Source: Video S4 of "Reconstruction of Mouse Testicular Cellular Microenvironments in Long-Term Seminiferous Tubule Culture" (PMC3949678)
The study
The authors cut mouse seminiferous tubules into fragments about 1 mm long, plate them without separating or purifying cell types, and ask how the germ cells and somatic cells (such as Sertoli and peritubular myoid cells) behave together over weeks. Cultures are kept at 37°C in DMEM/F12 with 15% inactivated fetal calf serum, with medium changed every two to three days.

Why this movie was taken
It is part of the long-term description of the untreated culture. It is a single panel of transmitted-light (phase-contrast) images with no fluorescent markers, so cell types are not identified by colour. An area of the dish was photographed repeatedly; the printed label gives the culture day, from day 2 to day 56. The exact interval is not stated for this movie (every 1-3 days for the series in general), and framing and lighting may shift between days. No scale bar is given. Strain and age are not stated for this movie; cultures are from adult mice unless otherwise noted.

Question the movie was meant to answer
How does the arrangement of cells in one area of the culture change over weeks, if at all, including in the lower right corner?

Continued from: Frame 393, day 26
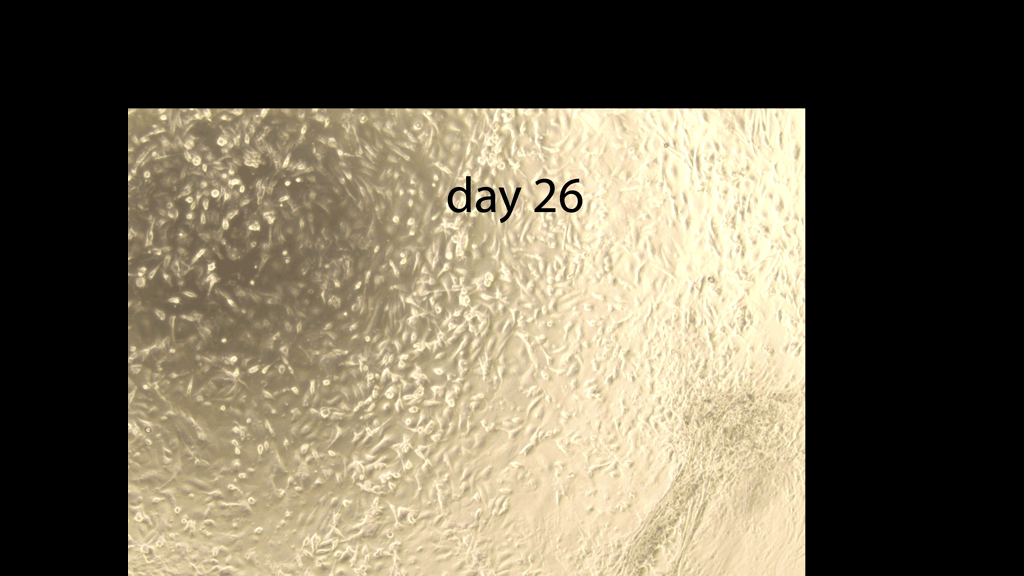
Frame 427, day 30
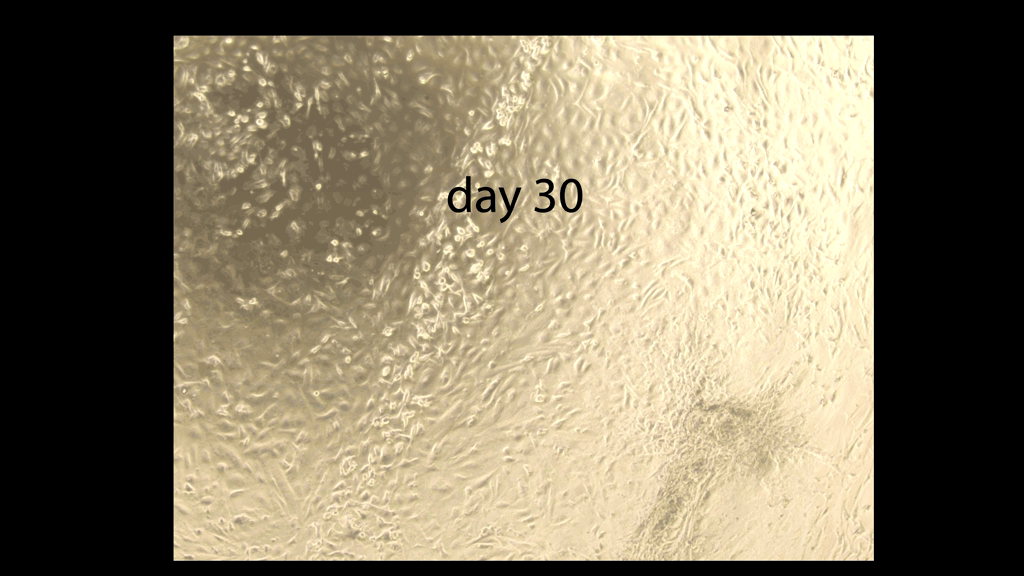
The somatic cells are drawing the lower right node into a denser, irregular hub. At day 28 it was still fairly diffuse, and a slit separated the cable from its parallel strand. By day 30 the slit is indistinct, the cable has darker, crowded patches, and the node has a dense, arched rim along its top. The view now includes its far side, where the mass fans out and fine strands radiate into flat sheet, while its near side still grades into neighbouring cells. Pull from several directions, with cell-cell adhesion holding the centre together, would produce this shape. Darkening suggests piled-up cells, but recruitment and proliferation cannot be separated.

The refractile stripe has sharpened into a narrow row of rounded, touching cells between flatter fields, so day 26's apparent merging was temporary. Its neighbours probably spread and aligned up to it, while its own cells adhere to each other or rest on poorly adhesive material. Round cells are also fewer in the field beyond the stripe, through respreading or loss.

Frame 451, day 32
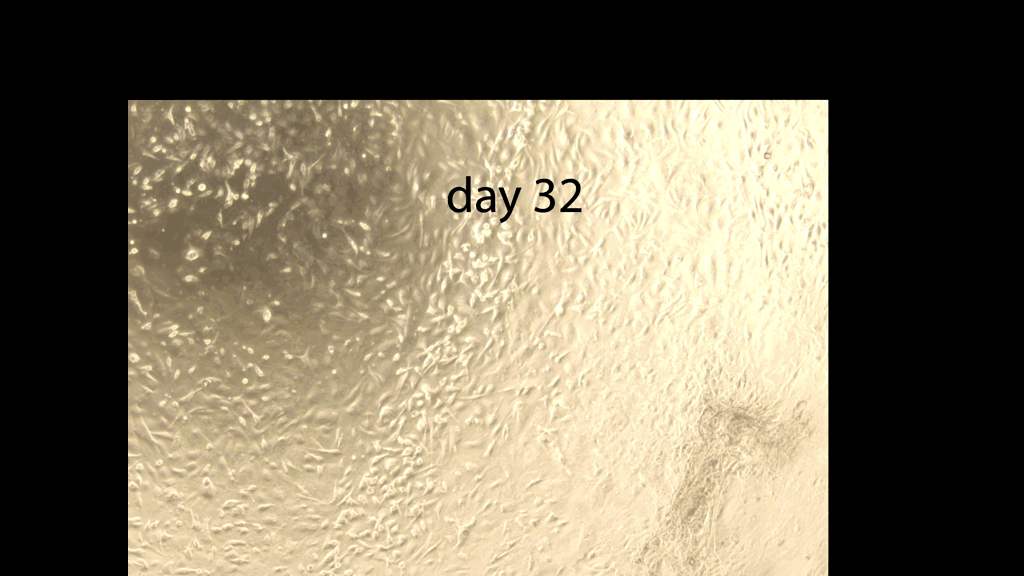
The somatic cells are holding the lower right node together but redistributing its mass, so day 30's hub was not a settled endpoint. The arched rim has become more angular, the centre looks paler, and the cable now runs into a bent cord with a short side arm on the flank that fanned out at day 30, leaving a concave inner border. Unequal pull along these two directions would draw a hub into this shape, and cells thinning out from the centre could add to it. Brighter lighting may exaggerate the paleness, but not the changed outline. The node has not clearly grown, and the view ends close to its far side.

The refractile stripe has loosened again: its row of rounded, touching cells is now a wider, blurred band of short, mostly elongated cells mingling with their neighbours. Respreading and migration probably dominate, which argues against a permanently poorly adhesive track. In the field beyond, spindle-shaped and rounded cells remain loosely packed, so condensation is still local.

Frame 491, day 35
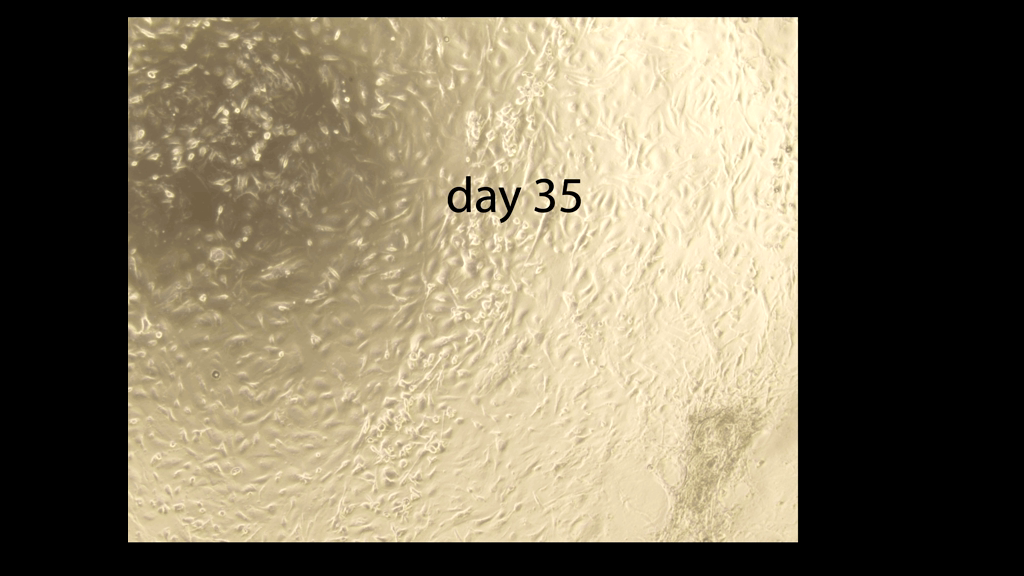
The somatic cells have pulled the lower right node into a compact wedge. Day 32's side arm is no longer distinct, and the concave border beneath it has been replaced by a filled body with a short, straight upper edge that funnels into the cable. Contraction probably drew the arm inward, with cell-cell adhesion keeping the mass together; the arm's cells could also have spread into the sheet. A paler centre lies within the darker rim, which suggests uneven cell piling; a lumen is not shown. Fine strands flank the wedge beside smooth, sparse sheet, consistent with continued pull on its surroundings. The node is tidier, but not clearly larger.

The refractile stripe has regrouped into separate clusters of rounded, touching cells, with long spindle cells running alongside. Its cells thus repeatedly switch between spreading and adhering to one another. In the field beyond the stripe, spindle-shaped and round cells persist without forming a comparable node.

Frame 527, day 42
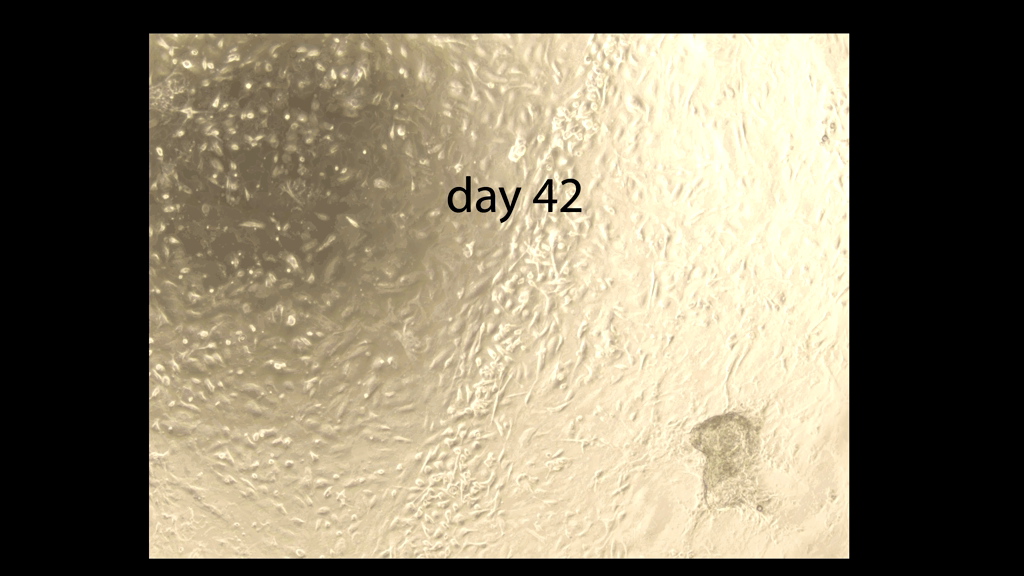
The somatic cells have rounded the lower right node into a discrete, tissue-like body. By day 39 the wedge had become a compact block with a dense upper rim, and its broad cable was gone, leaving a blunt, frayed end. Contraction probably drew the cable's cells into the node, or the cable snapped and recoiled; some cells may also have spread or detached. By day 42 the body has a smooth, domed head, a narrower waist and a splayed foot with fine strands, while a long thin strand runs from its top into the sheet. Strong cell-cell adhesion would round the head while the remaining anchors stretch the foot. The body is denser and better bounded, but compaction explains this without growth, and no lumen or tubule wall is resolved.

The refractile stripe tightened into a nearly continuous row at day 39, then loosened again into clusters and short cells, so its cells still regroup without condensing into a similar body.

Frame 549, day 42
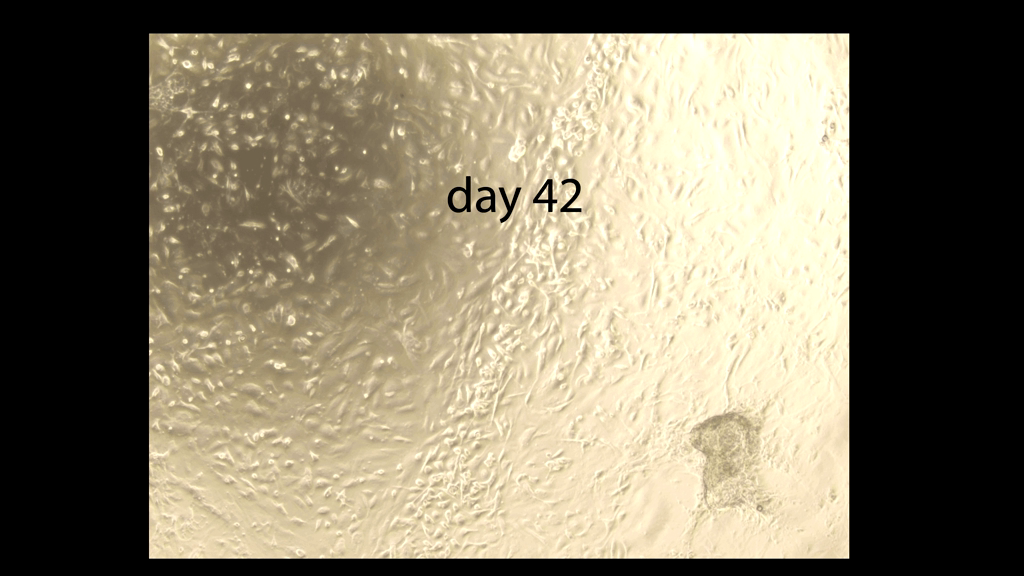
The culture has not advanced: this is the same day 42 photograph held on screen. The lower right body keeps its domed head, waist and splayed foot, and every cell in the stripe and the field beyond stays in place, so the stillness says nothing about contraction, motility or survival.

The state to carry forward is a strongly local outcome. In the lower right, cells have gathered into one cohesive body, still tethered by fine strands to a smooth, flat sheet. Beyond the stripe, rounded and spindle-shaped cells remain separate, with no comparable body; the dark shading there is uneven illumination, not thicker tissue. Adhesion and tension are therefore probably unequal across the dish, perhaps because the cell mixture differs, but unlabelled images cannot test that. Later days should show whether the body holds its shape, rounds further as its tethers give way, or spreads back into the sheet as the day 15 ridge partly did.

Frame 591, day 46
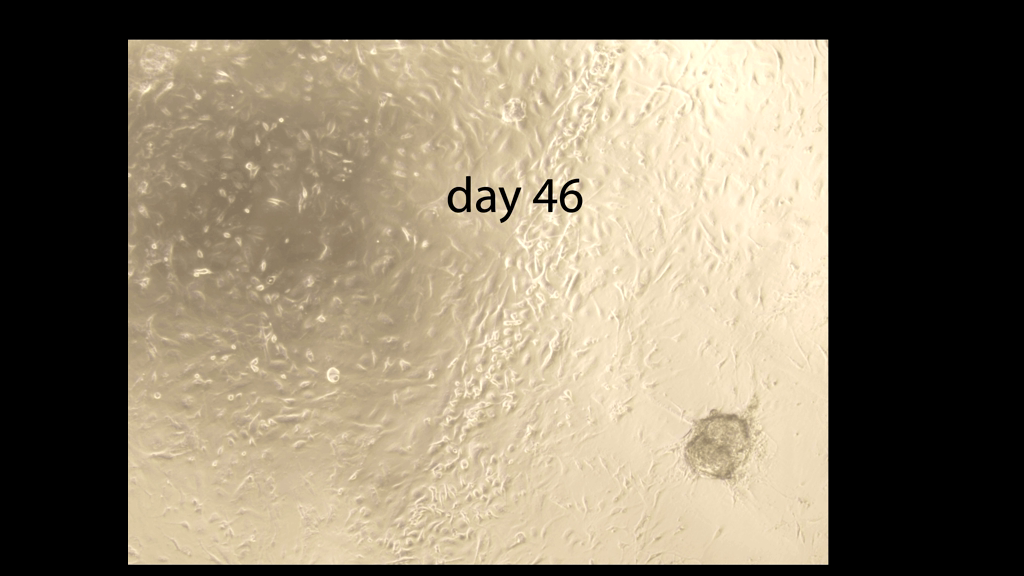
The somatic cells have rounded the lower right body into an aggregate with a near-circular outline, which answers day 42's question: it compacted as its large attachments gave way, rather than spreading back. By day 44 the splayed foot had narrowed to a single oblique tail with fine strands, and by day 46 the tail is gone, leaving a short spur on the opposite side and a halo of short radial strands. Cell-cell adhesion and cortical contraction probably acted like surface tension once the anchors weakened; the tail may have been drawn in, snapped or dispersed. The outline is smaller than at day 44, partly because the tail has gone, so nothing points to growth, though height is unknown. Curved internal boundaries suggest lobes or folds, but no lumen or tubule wall is resolved.

The refractile stripe broadened at day 44, then became narrower at its upper end. Beside it, a small clump has become a rounder rosette. Farther off, fewer round cells stand out, through respreading or loss, although weaker contrast exaggerates this.

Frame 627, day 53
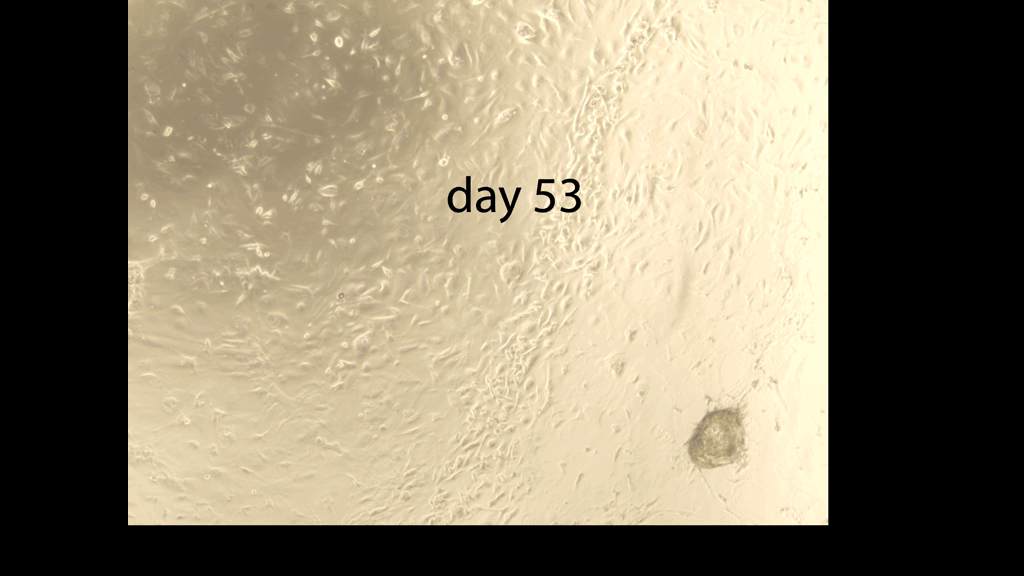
The somatic cells in the lower right body appear to be cycling through tension and release while staying compact, so day 46's loss of large anchors was not final. By day 49 two cellular tethers ran out on the side facing the sparse sheet, one where day 46's spur had been and one new, which continued as a long beaded strand; the edge between them was taut and straight, as if both were pulling. Surface cells probably crawled out, or existing strands thickened. By day 53 both broad tethers are gone, leaving bristly spikes, a few fine strands and scattered fragments near one former tether, as retraction or breakage would leave. The body's outline is about 15% smaller than at day 49, and no visible outgrowth replaces it; cell loss or compaction fits better than growth, though its height is unknown. The paler centre could be thinner tissue or brighter lighting, not a proven lumen.

The refractile stripe tightened at day 49, then loosened at its lower end. In the field beyond, bright cells are sparser than at day 44, and one round cell became a touching pair at day 49; division or adhesion is possible. No second body has formed in view.

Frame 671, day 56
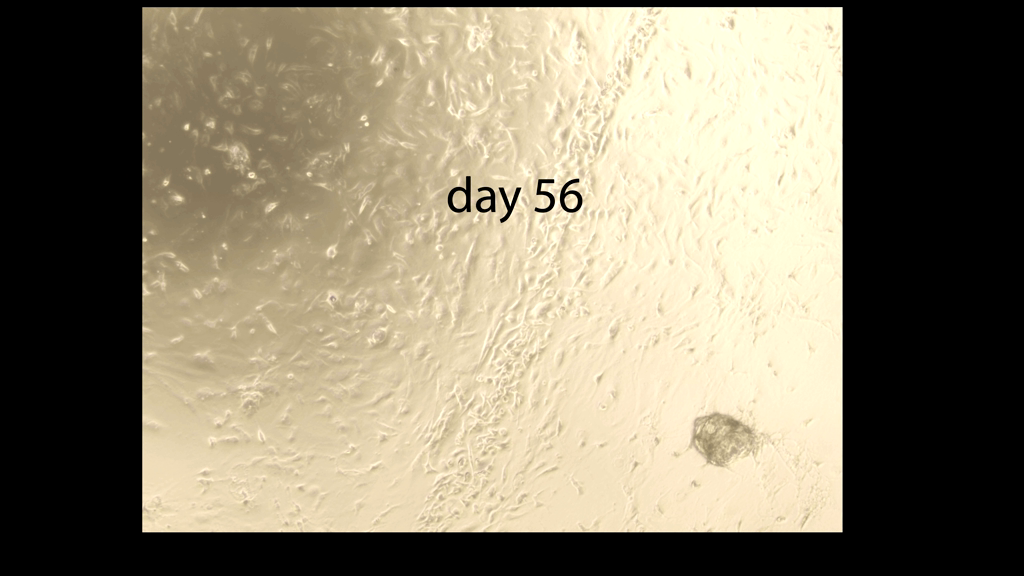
The somatic cells have kept the lower right body compact to the end of the record, but its surface and anchoring are still changing. The bristles and broken tether that faced the open sheet are gone, and another flank now frays into a fine mesh and a granular trail over the sheet. The body may have rolled as one set of anchors failed, or its cells retracted there and crawled out or shed here. Its outline is more faceted, and dark, crossing strands divide paler patches where day 53 had a paler centre. Folds or bundles of contractile cells are likely; lumens are not shown. The outline is about a tenth smaller than at day 53 and roughly a quarter to a third smaller than the day 39 block, so the body has been shrinking or compacting, not growing.

The refractile stripe has tightened again at its lower end, with long spindle cells aligned beside it. In the field beyond, small clusters of bright cells stand among clearly fewer single ones than at day 42. Flattening, detachment or death could each explain that thinning, and lower contrast exaggerates it.

Over eight weeks, then, scattered cells became a sheet, and one region condensed through ridge and node into a persistent aggregate while the loose cells beyond the stripe thinned; its cell types and any tubule-like interior remain untested.

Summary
Tubule fragments release somatic and germ cells, which must rebuild their contacts on a flat surface. Adhesion to the dish favours spreading, while cell-cell adhesion and contraction favour gathering; the movie shows the balance shifting, though these forces are inferred from shape.

At day 2 the tissue was mainly compact fragments and loose round cells. Flattened cells spread from days 3 to 6 and made a near-confluent sheet by day 8. Gaps opened at days 7 and 9 and refilled within a day; at day 11 the sheet drew back on both sides of a stripe of round cells. By day 15 a dense ridge lay in the lower right. It loosened into a broad band with a small-celled core at days 16 to 21, and condensed from day 24 into a node with a cable. The node became a wedge by day 35, a compact block by day 39 and a rounded aggregate by day 46. Tethers came and went afterwards, but the body remained compact at day 56. Elsewhere, spindle-shaped and rounded cells stayed loosely arranged and became clearly fewer after day 44.

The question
The movie answers this partly. The arrangement clearly changes: fragments and scattered cells (day 2) become a sheet (day 8), and in the lower right a crowded ridge (day 15) and core (days 16 to 21) condense into a node (days 24 to 35), then a compact, rounded aggregate (days 39 to 56). This outcome is local; no comparable late body forms elsewhere in view.

The origin is less certain, because the view shifts and days are missing between 11 and 15; the stellate cluster and the oval aggregate, probably a tubule remnant, are both candidates. The aggregate does not grow after compaction: its outline shrinks by roughly a quarter to a third from day 39 to day 56. Its cell types, germ cell content and any tubule-like wall or lumen cannot be determined.

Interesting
1. A stripe of refractile cells lasts from about day 6 to day 56, repeatedly loosening and regrouping between aligned cell fields. At day 11 it is plainly a seam, with loose cells between two retracted sheet edges. A sister culture (Video S1) has two straight, parallel stripes in much the same orientation, which makes a mark on the dish more plausible, though a tension seam or leftover matrix remains possible. Persistence is fairly certain, apart from the day 11 to 15 gap; the cause is unknown. Laminin and cell-type staining, plus deliberate scratches, would test this.

2. The condensation reverses and resumes: the ridge loosens at day 16, recondenses from day 24, then gains and loses tethers at days 44 to 53. This suggests a tension balance rather than one-way assembly, with moderate confidence, since medium changes could contribute. In rat testicular cultures, cell-free zones open at about two weeks and contraction then draws clusters into cords (PMC3610873), a sequence this culture resembles without forming a lasting cord in view. Hourly imaging, laser cutting of tethers and myosin inhibition would test it.

3. Small polygonal cells flanked by elongated ones precede the aggregate (days 16 to 21), perhaps a Sertoli core with myoid neighbours, as in a tubule. Confidence is low. SOX9, smooth muscle actin and germ cell staining of sections would identify the cells; live labelling with EdU would separate recruitment from proliferation.

